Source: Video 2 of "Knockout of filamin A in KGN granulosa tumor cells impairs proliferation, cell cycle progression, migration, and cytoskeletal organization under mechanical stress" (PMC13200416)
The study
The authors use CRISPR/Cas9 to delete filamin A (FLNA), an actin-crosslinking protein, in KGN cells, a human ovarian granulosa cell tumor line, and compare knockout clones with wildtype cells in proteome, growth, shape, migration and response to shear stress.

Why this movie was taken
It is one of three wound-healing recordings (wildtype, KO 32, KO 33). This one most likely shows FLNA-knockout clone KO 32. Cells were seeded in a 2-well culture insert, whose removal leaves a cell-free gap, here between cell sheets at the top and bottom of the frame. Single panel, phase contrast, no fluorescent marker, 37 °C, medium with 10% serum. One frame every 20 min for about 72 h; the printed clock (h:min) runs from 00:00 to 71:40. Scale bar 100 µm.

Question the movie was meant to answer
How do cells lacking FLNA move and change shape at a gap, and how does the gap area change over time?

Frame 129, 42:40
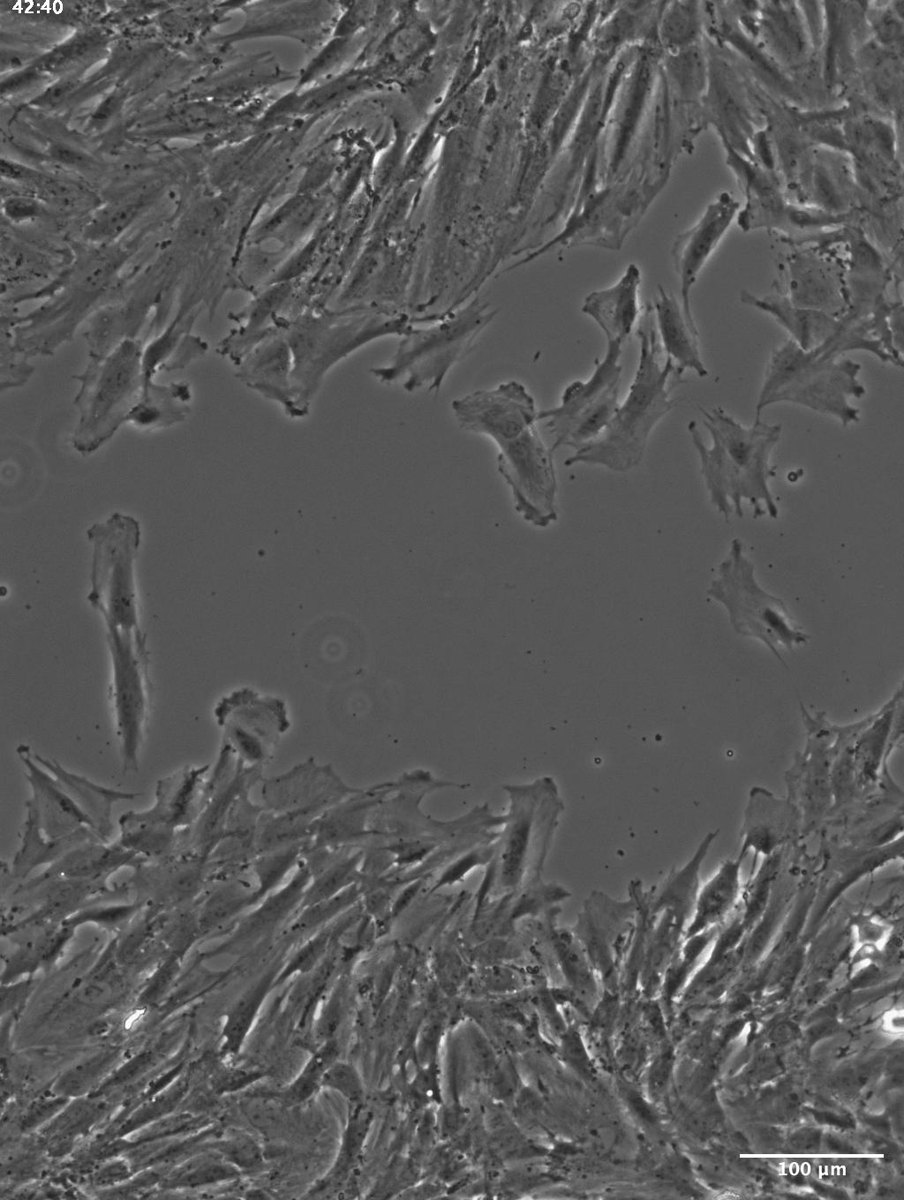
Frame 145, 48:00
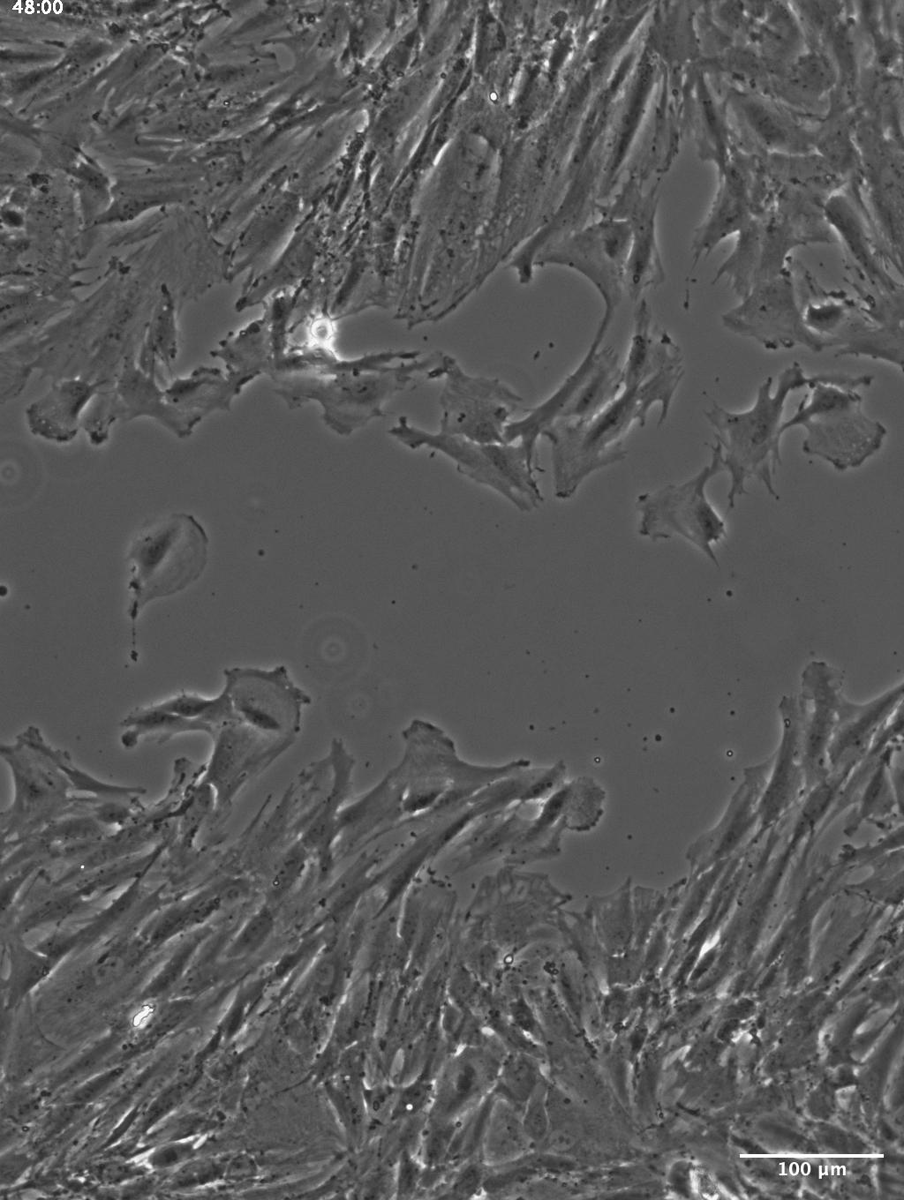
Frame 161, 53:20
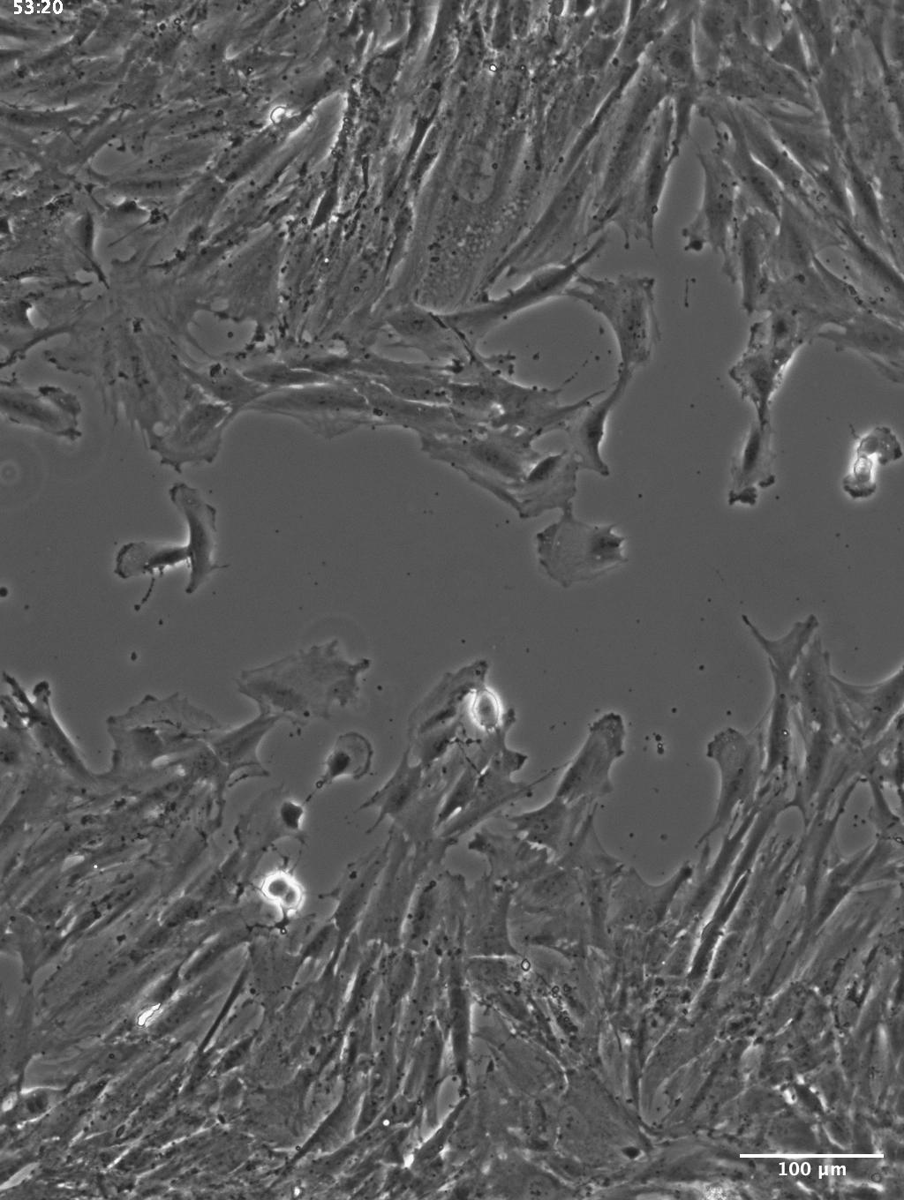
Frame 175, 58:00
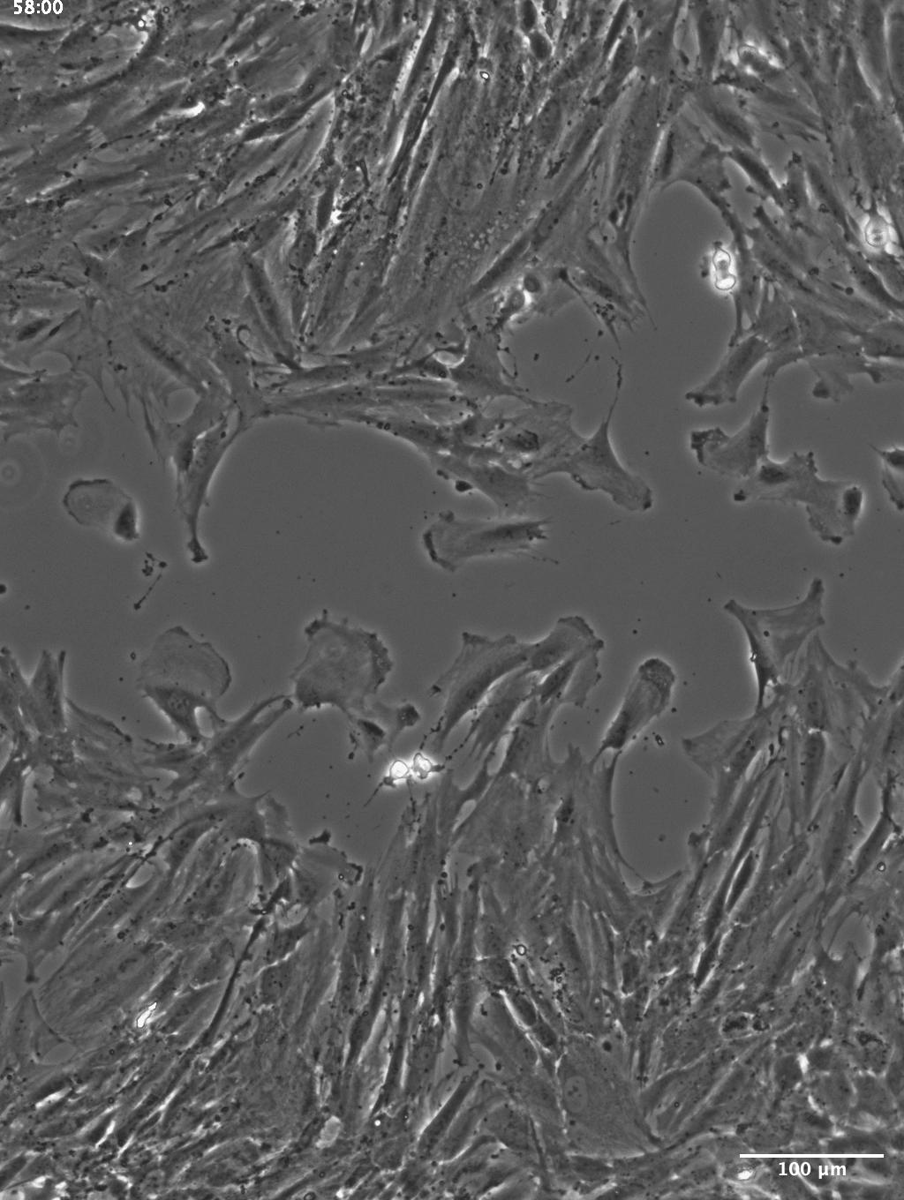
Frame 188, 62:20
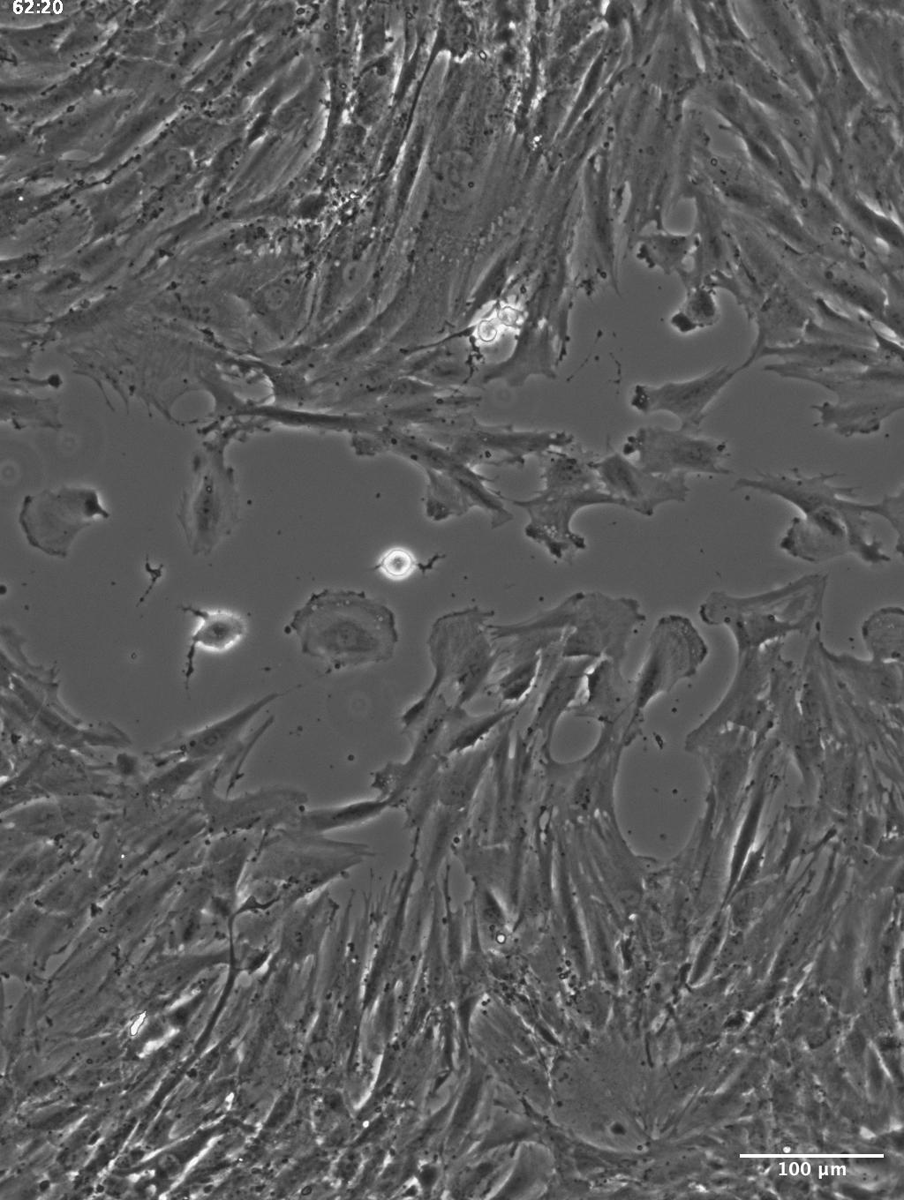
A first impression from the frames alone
A freed cell follows the corridor between the sheets in one direction for about 20 h. Seen: from tether rupture (about 42:00-42:40) until it rounds at 62:20, the cell's position along the gap changes in the same direction in every sampled frame, about 250 µm in total or roughly 12-13 µm/h. It crosses very little. It touches the upper front at least twice and leaves each time. Inference: ordinary random crawling would reverse or turn more over 20 h. Repulsion after contact with either edge could confine the cell to the strip, or its own polarity memory could be unusually long. The earlier notes record the distance but not the consistent direction. If corridor-following is real, free cells spend motility without closing the gap, which could add to slow closure.

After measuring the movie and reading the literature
A freed cell keeps heading along the gap
One filamin-A-deficient cell that broke free of its sheet moved about 265 µm one way along the gap in 20 hours, but it spent the first six hours mostly crossing the gap and turned while touching an opposite cell, and some cells in cultures without a gap also hold one course for 14 hours or more.

What speaks against my reading comes first. I read this as ordinary persistent crawling, yet none of 15 tracks from gap-free cultures was as fast as this cell, and none of the 4 lasting about 19 h or more was as straight. I also think a contact turned it, but that fits only one of its two contacts, and 5 of 11 gap-free tracks turn as sharply. The decisive tests, replicate collisions and blocked contact signalling, cannot be run here.

The course itself is real. A single cell breaks away from the lower sheet at about 42:40 and crawls until it rounds up at 62:20, probably to divide. It moves 265 µm left along the gap in 19.7 h and never goes back more than 1.7 µm. Drift, repeated frames and identity swaps are excluded.

The description needs correcting. For the first six hours the cell mainly crossed the gap: 72 µm towards the upper sheet against 50 µm along it. At 44:00-44:20 it touched an upper cell, put out a new front to the left, slowed, swung onto the gap axis as the contact was breaking, and sped up. That sequence resembles contact inhibition of locomotion, described in neural crest cells. A second contact slowed it without a large turn.

Corridor-following is not supported. Among 11 gap-free knockout tracks of at least 14 h, 2 had straightness 0.97 and 5 reversed by no more than 5% of their net path; the others wandered, down to 0.23. So long one-way runs occur without flanking sheets. In the two other gap recordings, 3 of 3 freed cells moved diagonally or across. In this movie 2 of 3 other freed cells also went left along the gap, which keeps a local cue or steering possible but is too few to decide.

Seen are the course, the contacts and their timing. Their cause is inferred from one cell. Nothing here ties the behaviour to filamin A: one wildtype freed cell was followed for only 5.7 h, and knockdown in another cell line left directionality unchanged.

The source paper stresses vertical movement, while its own trajectory plots show sideways runs of 200-400 µm in all three lines. The idea that such cells slow closure was not tested. What remains is one more example of known single-cell behaviour, of low interest.

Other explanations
1. Active corridor-following, with sheets keeping free cells on the strip axis (about 10%). For: focal cell after frame 147 and 2 of 3 other freed cells in this movie; focal speed above all 15 sparse tracks. Against: early crossing of 72 µm; no lower-front contact in the focal track; freed cells in the other 2 gap movies ran diagonally or across (3 of 3 cells); sparse cells without flanking sheets hold courses of 14-16 h.
2. Leftward cue in the field such as a coating gradient, flow or substrate track (about 6%). For: 3 of 4 freed cells here go left; the published KO 32 rose plot leans left. Against: one daughter went right, and the upper cluster grew right.
3. Unusually long polarity memory special to freed or FLNA-deleted cells (about 3%). For: no 19 h sparse track was as straight (0 of 4). Against: those cells are slower, which lowers measured straightness; WT persistence was not measured.
4. Drift, splicing or identity swap (under 1%): excluded by checks.
Within the main explanation, a spontaneous turn coinciding with contact 1 is the chief alternative to contact repulsion (about 45%; 5 of 11 sparse tracks turn as much).

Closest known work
Nearest opened: PMC3773336, contact inhibition of locomotion in neural crest cells in 2D and on 22 µm lines. Same: contact, slowing, new front away from contact, speeding up. Differs: counted collisions and reversal on lines; here one contact, in a gap between sheets. Left as new: only this single example in FLNA-knockout KGN cells.
PMC13200416 (opened): same cells and movie; plots trajectories with long sideways runs but, in passages read, no freed-cell or contact analysis.
PMC2773003 (opened): FLNa knockdown HT1080 cells keep speed and directionality in about 5 h recordings. Same: FLNA-deficient single cells crawl with directionality. Differs: cell line, duration, no gap.
PMC2835765 (not opened, abstract only): directional flights within a correlated random walk in MCF-10A.
PMC2927909 (not opened, abstract only): review of contact inhibition of locomotion.

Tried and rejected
Drift, repeated frames, identity swap. Sparse tracks were checked in crops, and segments where the tracker lost the cell or switched were dropped. Contact as the general cause of turning: not established, 1 of 2 contacts, and 5 of 11 sparse tracks turn as much. Common corridor heading: not seen in the other 2 gap movies. Sparse tracks were hand-picked and many cells had neighbours, so they are a rough comparison. Effect on closure not measured. WT random motility (MOESM7) not opened, so no knockout-specific claim is made.

